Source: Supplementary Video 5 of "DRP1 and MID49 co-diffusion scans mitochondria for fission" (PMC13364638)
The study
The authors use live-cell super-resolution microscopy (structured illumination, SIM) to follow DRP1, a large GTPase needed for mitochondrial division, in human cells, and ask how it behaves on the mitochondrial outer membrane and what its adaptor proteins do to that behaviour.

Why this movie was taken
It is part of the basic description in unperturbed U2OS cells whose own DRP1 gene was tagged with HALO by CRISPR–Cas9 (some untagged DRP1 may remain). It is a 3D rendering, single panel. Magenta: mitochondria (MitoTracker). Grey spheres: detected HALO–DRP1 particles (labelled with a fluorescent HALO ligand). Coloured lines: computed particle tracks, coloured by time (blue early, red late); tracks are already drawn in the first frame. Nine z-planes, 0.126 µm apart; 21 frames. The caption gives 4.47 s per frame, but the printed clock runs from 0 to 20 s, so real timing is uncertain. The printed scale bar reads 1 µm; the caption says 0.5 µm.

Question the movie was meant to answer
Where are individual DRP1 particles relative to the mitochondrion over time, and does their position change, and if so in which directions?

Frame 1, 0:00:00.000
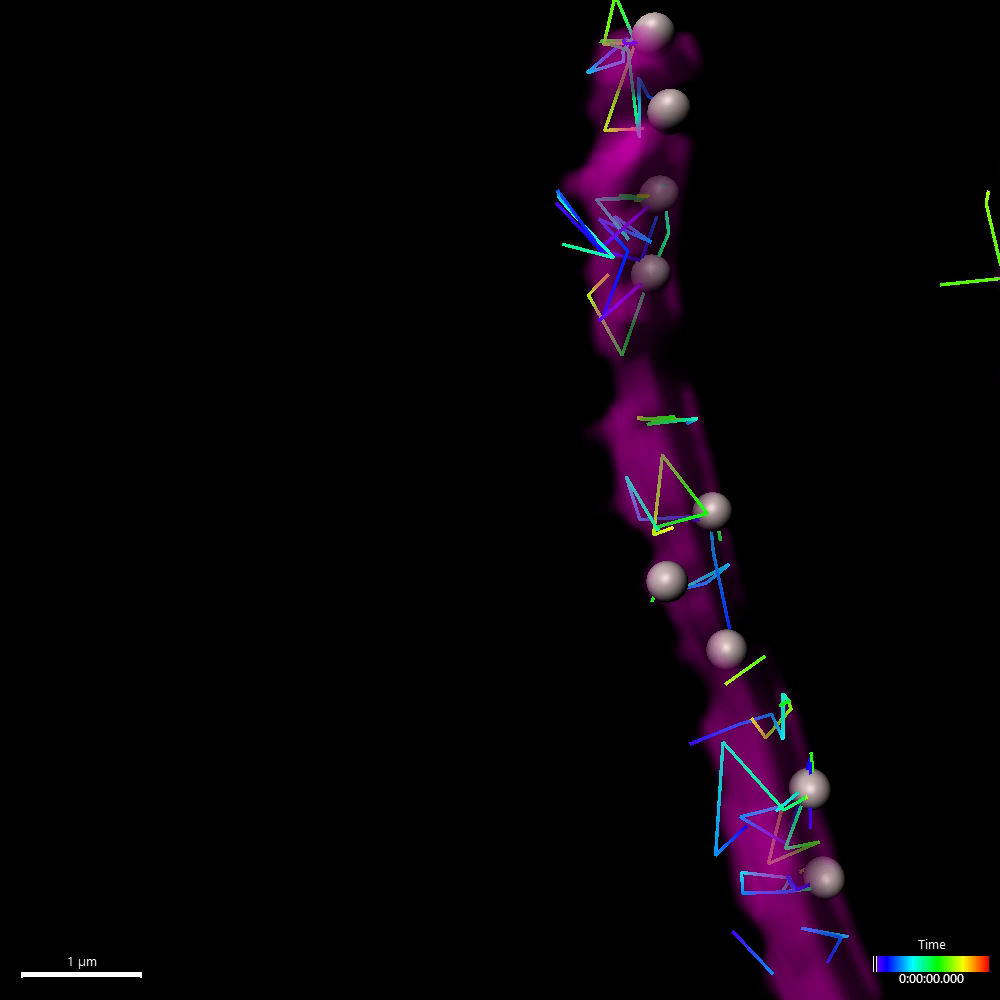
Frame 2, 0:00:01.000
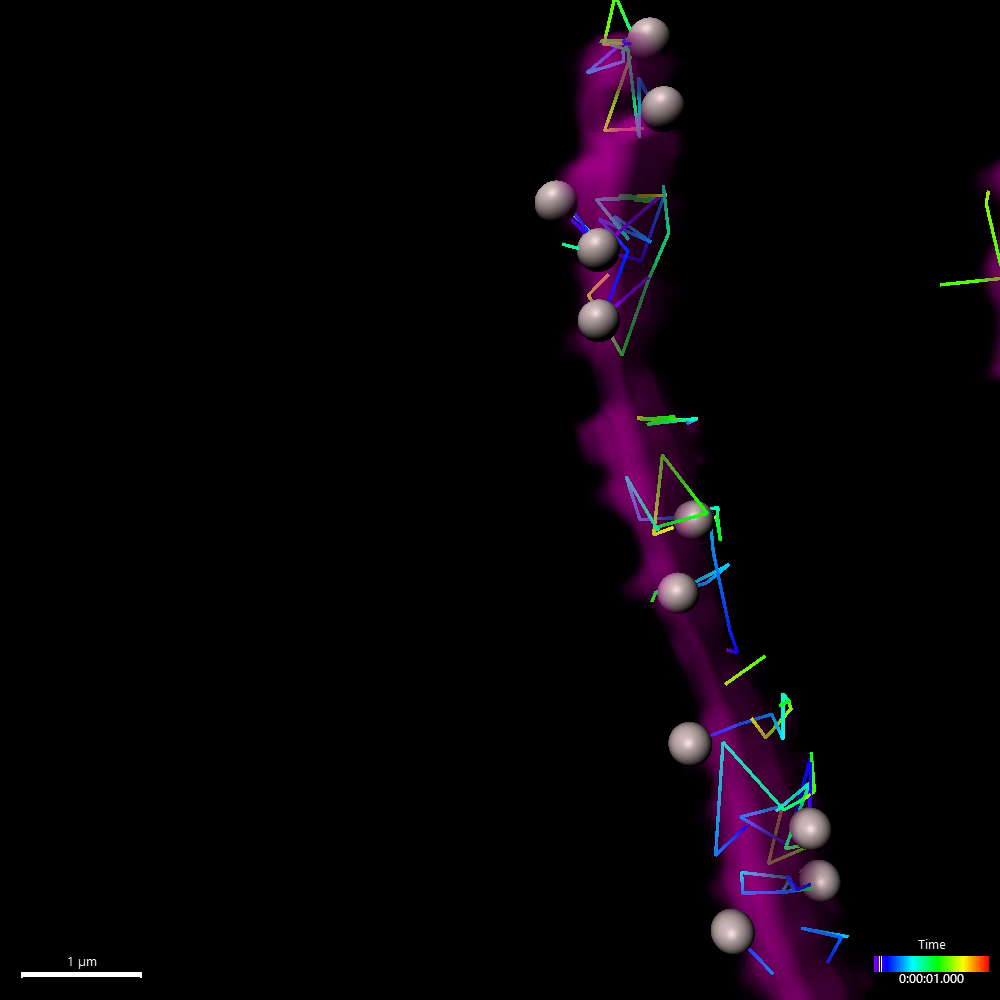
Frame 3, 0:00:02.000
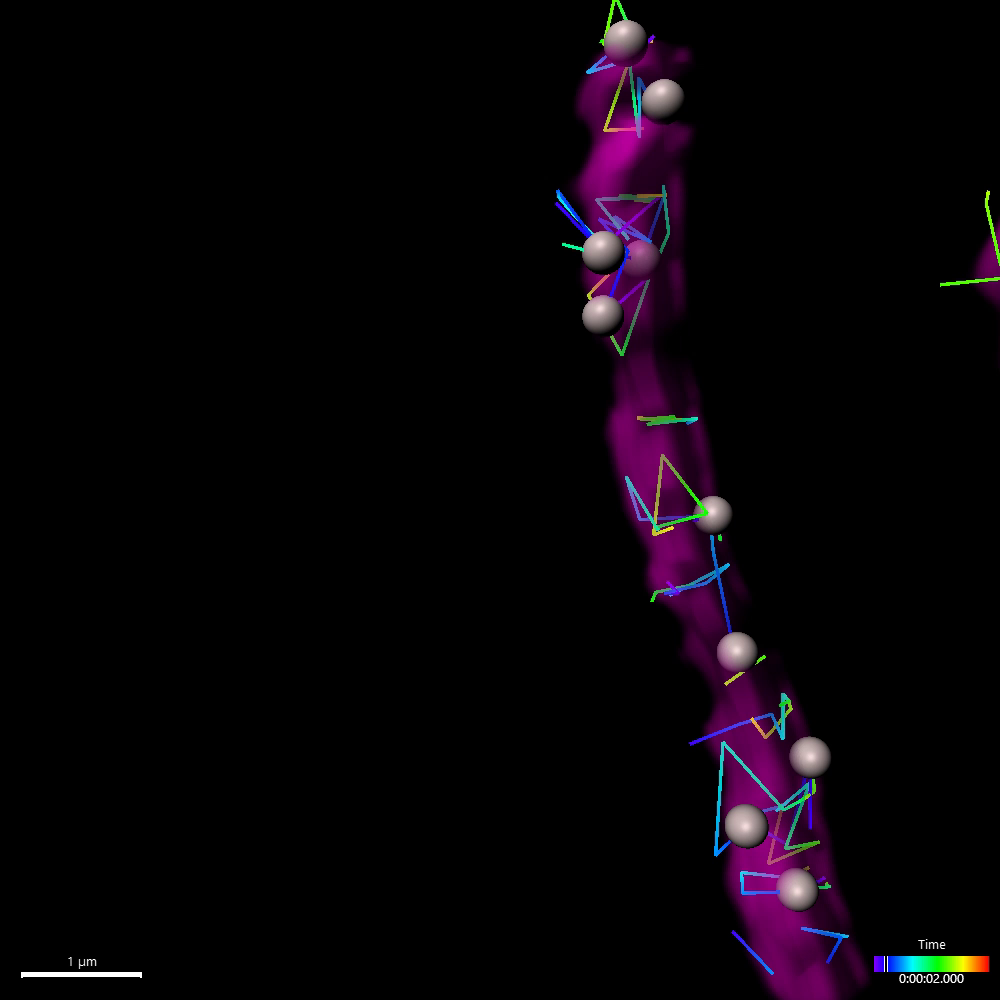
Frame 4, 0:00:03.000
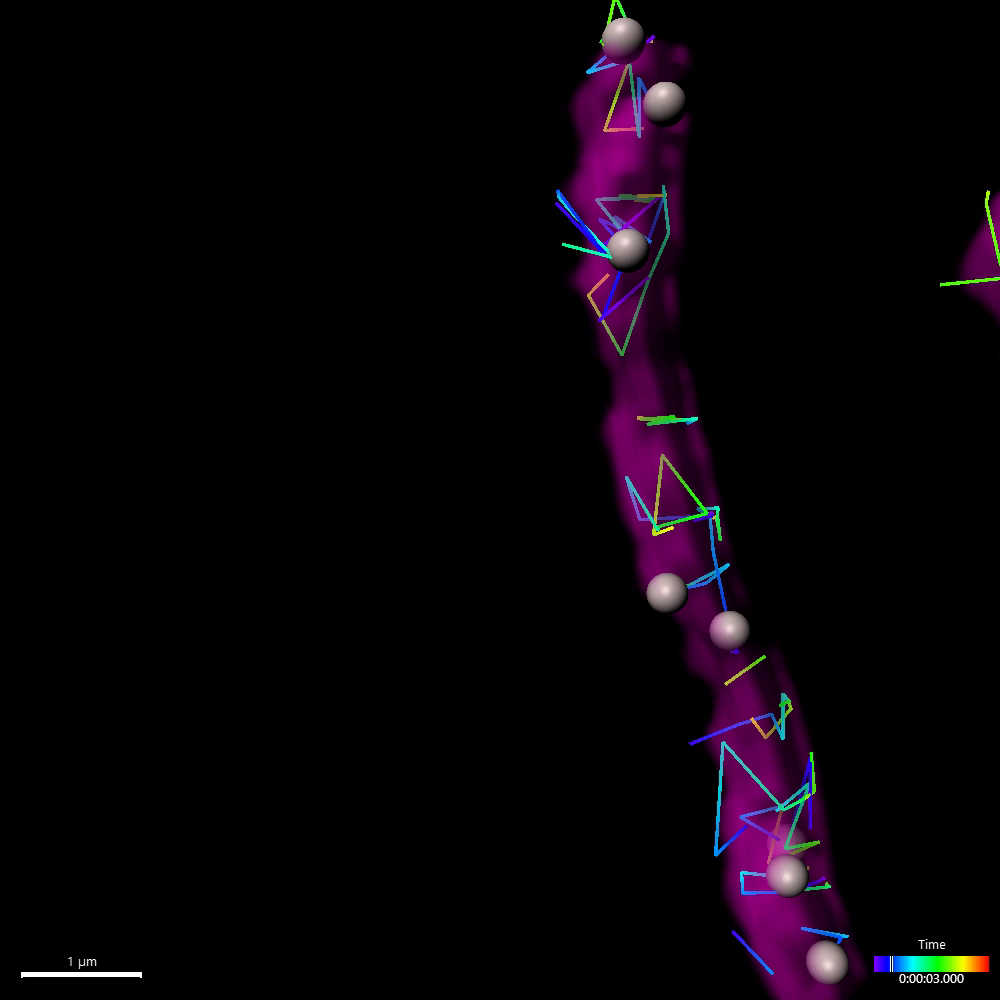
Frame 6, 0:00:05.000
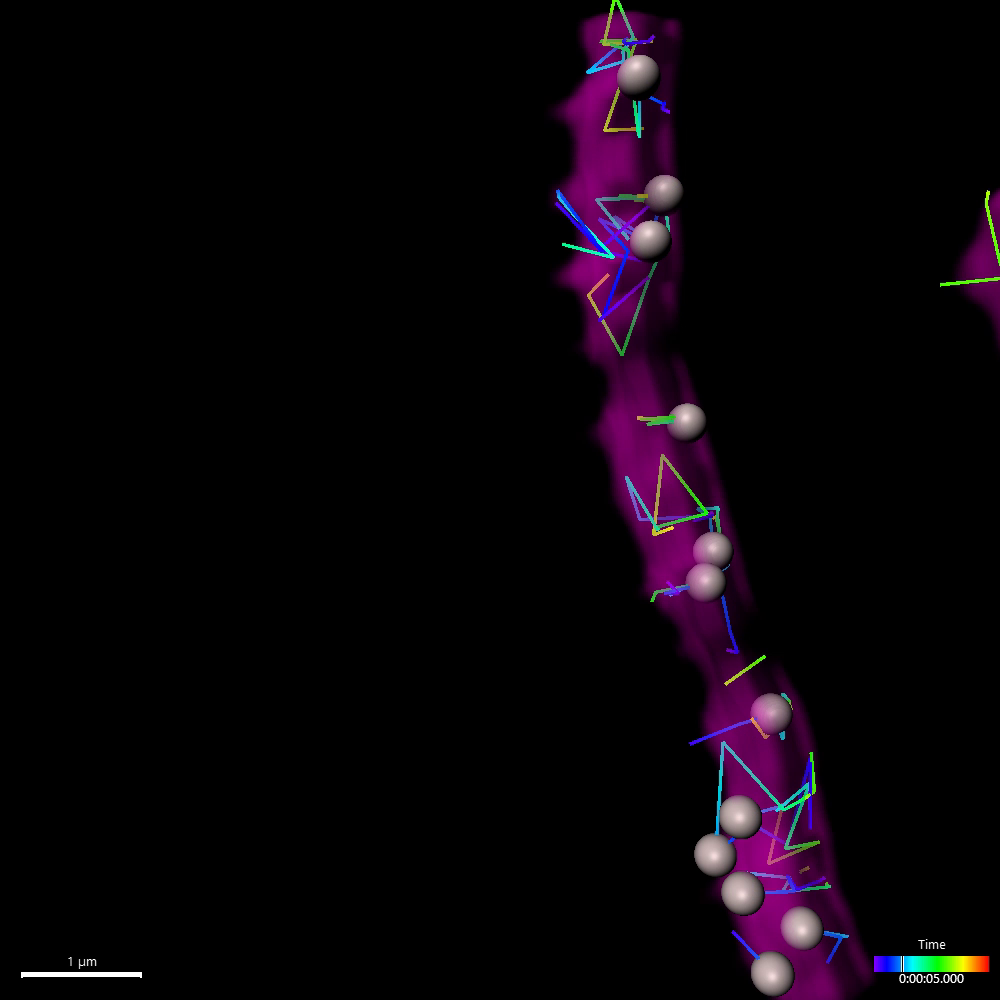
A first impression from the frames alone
DRP1 tracks pinned at one level of the tubule but free to move across it. Seen: the below-neck particle is found in about nine time points between frames 5 and 17 spread over about 0.5 µm crosswise but only a few hundredths of a micrometre vertically in the view. A second track at mid-tubule, frames 1-13, spans about 0.65 µm across, and its slant roughly matches the perpendicular to the tilted tubule. The summary noted only the first. Established: DRP1 oligomers wrap around tubules, and ER and actin can mark division sites as circumferential contacts. Inference: two such levels suggest local barriers or rails that permit movement around but not along, perhaps an ER wrap, adaptor band or incomplete DRP1 ring sampled at different arcs. The slanted second track is harder to explain by noise along one view axis. The first is nearly horizontal rather than perpendicular to its local axis, so depth error remains a serious alternative there.

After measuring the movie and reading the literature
DRP1 "sideways" tracks mostly follow one depth-like axis
On one mitochondrion, two DRP1 tracks do stay at one level while spreading crosswise, but a second view of the same data shows that both spread along nearly the same direction, probably the poorly resolved depth axis of the microscope, so they are not evidence for a barrier or rail guiding DRP1 around the tubule.

DRP1 must assemble around a mitochondrial tubule to divide it, so a spot that stayed at one level while travelling around the tube would matter. The test that would settle this, a depth error measured on immobile DRP1 in the raw stacks, cannot be run on a rendered movie. What follows concerns two tracks on one mitochondrion.

Both tracks are real. The one below the neck has nine detections in frames 5-17, spanning 62 px across and 8 px vertically; the other has ten in frames 1-13. Track 1's count alone is no more than uniform placement reaches at its 95th percentile.

Supplementary Video 4 is the same mitochondrion from another angle, so 126 spheres could be triangulated. The two tracks run 8.8 degrees apart in 3D, close to the direction in which all spheres scatter most, three times more than in the other cross direction. The slant of the second track is therefore not independent evidence. Ten of ten recurrent levels show the same bias, one only marginally. Both tracks are lines, and track 1's depth range exceeds the lateral width of the tube there.

I infer, without marked axes, that this direction is optical depth, where 3D SIM resolves about 300 nm against 120 nm laterally. The range fits the roughly 1 µm stack with Video 4's bar; the movies' bars disagree.

Several measurements go against a simple depth error. Some spots repeat with tight depth; the repeated-spot control pointed 41 degrees away, with a very wide cone; track 1 lies further from the common axis than its own bootstrap cone; and steps between frames are as large along the tube as in depth. Switching of the fitted depth, or some real motion, must contribute.

What is seen is that detections recur at discrete levels more than uniform placement gives, and that two rarely share a level in one frame: 3 pairs against 11.9 expected. One stalled assembly per level, or a detector that cannot separate upper from lower parts, would each do this.

The nearest known work I opened, Ji et al. 2015, saw stationary puncta and possible encirclement and judged 3D-SIM insufficient to decide. The source paper already reports stalling and rotation, and a reviewer doubted an earlier Video S5, which was exchanged.

The observation stands; the barrier or rail reading is not supported. A mainly depth-axis origin is about 60% likely, real circumferential motion about 25%.

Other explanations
REAL CIRCUMFERENTIAL MOTION at a fixed level (about 25%). For: levels are clumped (best window 13 distinct frames; uniform placement median 8, 95th percentile 9), tight-depth spots exist, Video 7 shows DRP1 shifting in plane at a tip, and the paper and Ji et al. describe rotation or possible encirclement. Against: straight lines in one shared direction, little lateral component. Track 1's count (9) is no more than the null's 95th percentile. A barrier or rail is a further, untested step: no ER, actin or adaptor marker.
SEPARATE UPPER AND LOWER STALLED PUNCTA linked as one track, fully resolved by the detector (about 10%). Against: co-detection is far below chance; if resolution merges them, this belongs to the best explanation.
WHOLE-FIELD DEPTH JITTER OR DRIFT (about 2%). Against: correlation with other particles in the same frames is negative, -0.46 and -0.37, on only 9 and 10 points.
Remainder: a truly flattened tubule or other causes, untested.

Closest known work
NEAREST: PMC4755738 (Ji et al. 2015, passages opened). Same: live 3D-SIM of tagged Drp1 in U2OS, stationary puncta at constrictions, motile puncta that "appear to encircle the mitochondrion to a significant degree", with resolution "not sufficient to answer this question definitively". Different: no level-confined crosswise tracks or same-level exclusion in those passages.
PMC13364638 (source, opened): rotation at stalled sites, chiefly from 2D data at 112 ms; no level-confined tracks or rails in the passages read.
PMC10497409 (Li et al. 2023, passages opened): 3D SIM about 300 nm axial, 120 nm lateral, distorted axial views. Explains the bias; not about DRP1.
PMC4574297 and PMC11245118 (not opened, search results only): ER and actin at division sites.
LEFT AS NEW: only the two-view measurement on this one mitochondrion, which is a caution about the movie, not new biology.

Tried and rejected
Uniform chance placement as the cause of the levels: rejected overall, though track 1's count alone is borderline.
One constant depth error for an immobile particle: not adequate, given the tight-depth clusters.
Whole-field jitter: no support.
Same-level exclusion as a two-view matching loss: still present in main-view detections alone.
The repeated-spot control was box-selected and its direction unstable (90% cone 55 degrees), so it does not calibrate depth error and did not support the shared axis.
The first 74-sphere matching contained wrong pairs and was replaced by 126 spheres. Levels were chosen in windows of +/-0.03, which limits their spread along the tube by construction, so only depth against lateral spread is used from them.
Text extraction of the review file failed.

